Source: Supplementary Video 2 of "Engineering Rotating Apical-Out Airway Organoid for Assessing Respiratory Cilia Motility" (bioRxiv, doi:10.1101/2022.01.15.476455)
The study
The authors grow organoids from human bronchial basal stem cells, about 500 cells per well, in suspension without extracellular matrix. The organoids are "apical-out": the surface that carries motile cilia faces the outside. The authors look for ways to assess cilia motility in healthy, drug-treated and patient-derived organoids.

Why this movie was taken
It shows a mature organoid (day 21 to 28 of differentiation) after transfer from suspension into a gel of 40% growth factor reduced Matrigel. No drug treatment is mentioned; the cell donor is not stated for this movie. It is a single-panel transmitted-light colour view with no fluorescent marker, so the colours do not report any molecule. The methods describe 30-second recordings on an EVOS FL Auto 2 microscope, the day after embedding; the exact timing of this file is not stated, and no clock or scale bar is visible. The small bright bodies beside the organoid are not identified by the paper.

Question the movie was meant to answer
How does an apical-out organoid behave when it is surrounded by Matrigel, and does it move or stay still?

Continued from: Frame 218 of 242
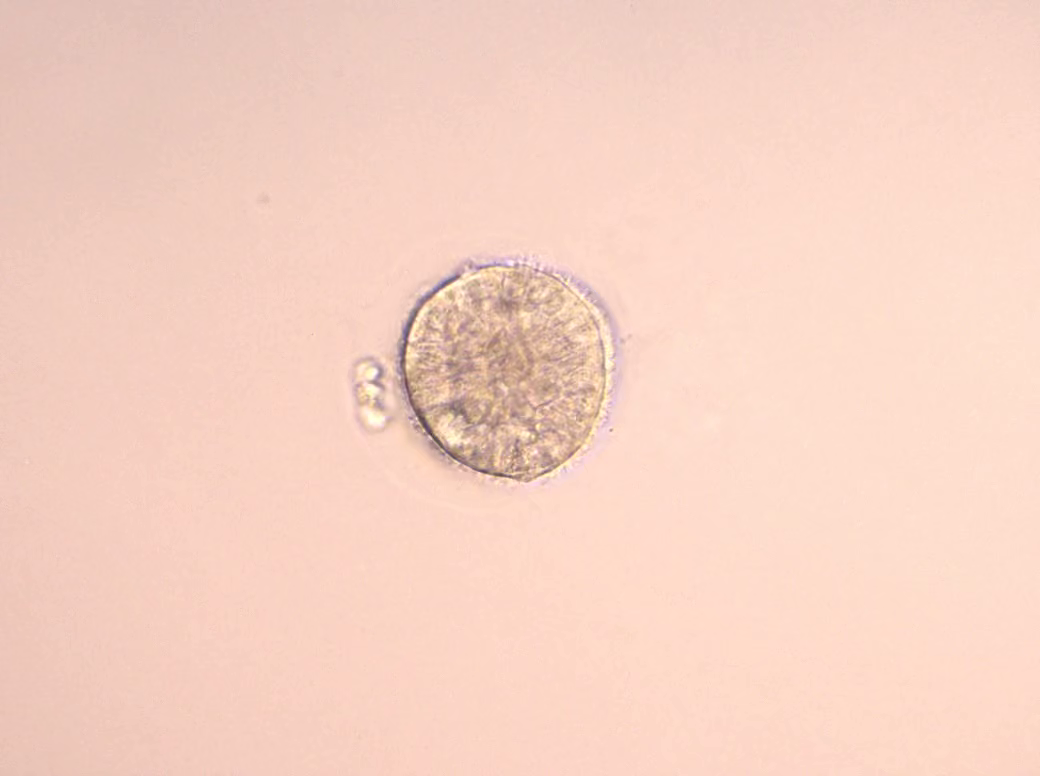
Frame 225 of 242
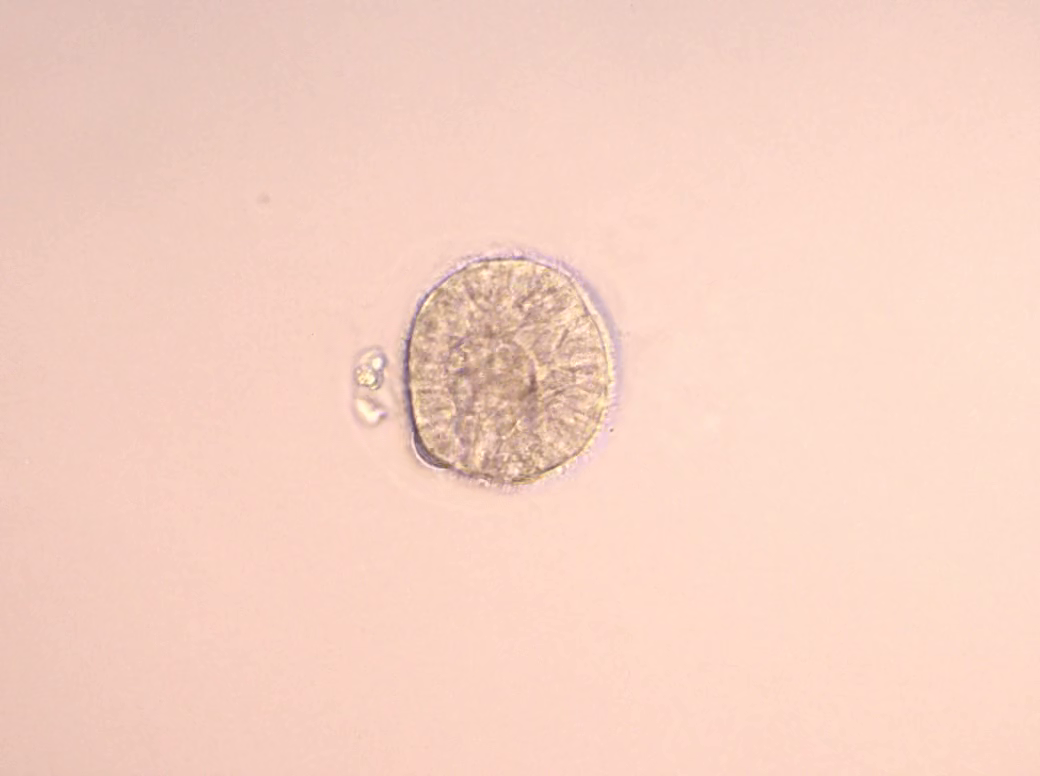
The organoid starts a seventh lap with its cilia still driving it in the same direction. The surface bulge comes back into profile at the lower flank as a pale patch, then a full dome, then a low, dark-edged cap about 15° further clockwise. This entry is about 30 frames after the last, a third short lap. The tissue seems frozen between some neighbouring frames, but every fourth image in the file repeats the one before it, in the slow and quick laps alike, so these pauses are not the cilia stopping and do not explain the shorter laps.

A curved line briefly runs from the upper epithelium, where the cleft was, to a loop in the core; a dark focus and then the oval outline follow. The cleft may therefore be the mouth of an infolding that reaches the core cavity, which could reconcile my two readings of the dark mark, though overlapping depths could mimic this.

The refractile bodies begin another forward push, about a tenth of the organoid's radius, but remain held outside.

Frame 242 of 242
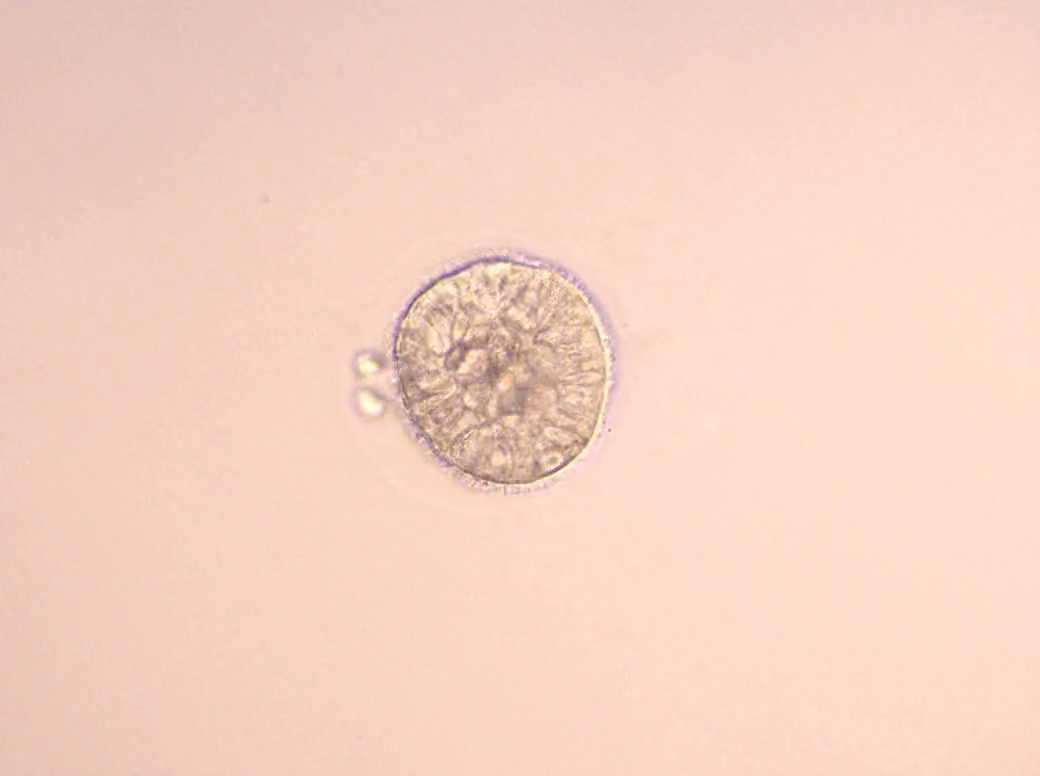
The organoid ends the movie still rolling clockwise in place, its cilia apparently driving it to the last frame. The surface bulge travels about 80° past the refractile bodies, stands as a clear dome just beyond them, then leaves profile, completing a sixth full circuit since its first exit. This last circuit again takes about 30 frames, so the pace reached after about frame 150 holds to the end and the organoid shows no sign of tiring.

As the profile rounds, tall cells radiate from a core holding two dark foci, then pale rounded bodies outlined in dark. My single-cavity reading may be too simple: the core could contain several small spaces or loose cells.

The refractile bodies move nearly a fifth of the organoid's radius with the epithelium and then start back, rocking once with the lap as before. Matrigel therefore seems to confine this organoid without locking its rotation, probably because the ciliated surface slips past the gel. Cilia remain the inferred motor, since their beat was never resolved and this movie has no cilia-blocked control.

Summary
This organoid is a compact ball of tall airway epithelial cells with its ciliated surface facing outward. In airway epithelium generally, dynein-driven ciliary strokes push fluid along the surface; on a closed ball, the reaction can turn the tissue, and similar organoids swim in suspension by coordinated beating [PMC9089294]. Here the organoid rolls in place throughout, clockwise along the visible rim and partly in depth, for about seven turns. Its surface bulge serves as a natural tracer: it first enters profile between frames 9 and 18, leaves by frame 31, and completes six circuits between that exit and frame 242. Until about frame 150 a lap takes about 38 frames, nearly 5 seconds if the file spans 30 seconds. After that it takes about 30 frames, and the whole lap is shortened evenly. Either the organoid turns nearly a third faster, or images were recorded further apart; the file cannot tell. The cleft, bulge and core pattern return in order, so the tissue turns almost rigidly about a steady, tilted axis. Viscous drag would stop it at once without drive, so torque must be continuous. Cilia are the likely source, but their beat is unresolved. The refractile bodies rock once per lap but stay outside.

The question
The organoid moves: it rotates persistently inside Matrigel but does not travel. The movie answers this clearly for this one organoid. Frames 9 to 31 show the first passage of the bulge, frame 54 shows the landmarks returning, and the later laps, such as frames 69, 121 and 178, repeat the sequence through frame 242. The refractile bodies and nearby specks do not circle, which argues against stage motion. This movie alone answers only partly why it turns, since it has no cilia-blocked control. The study's companion movies supply one: an organoid that spins before treatment stops rotating after 1 mM EHNA, a dynein inhibitor, while an untreated one keeps turning, and an organoid from a patient with primary ciliary dyskinesia (CCDC39 mutation) stays still beside a rotating healthy one. That supports cilia as the motor, though only single organoids are shown. A thin fluid layer between tissue and gel remains a guess.

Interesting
First, the rotation axis and direction persist over all laps, while the pace steps up by nearly a third near frame 150 and holds. Ciliated cells may keep fixed beat orientations with a net bias, perhaps through planar polarity or uneven ciliation; a real step in pace would need more net torque or less drag. I am confident of the persistence and of the shorter laps in the file, but not of their cause. High-speed imaging with frame timestamps, followed by basal body and ciliated-cell staining, could test this.

Second, the refractile bodies move with the passing epithelium by about a quarter to a third of its radius, then slide back, once in every lap. The uneven flank may press on an elastic gel, though ciliary flow that varies round the surface could contribute; I am confident of the link to the lap and unsure of the mechanism. Beads in the gel and in any fluid gap, tracked at different Matrigel concentrations, would separate these.

Third, the smooth bulge and the cleft recur on every lap. The bulge could be a swollen, extruding or non-ciliated cell, and the cleft a fold reaching spaces in the core. I am confident that they are lasting structures, but their identities are guesses. Confocal imaging with membrane, cilia and cell-death markers would identify them.

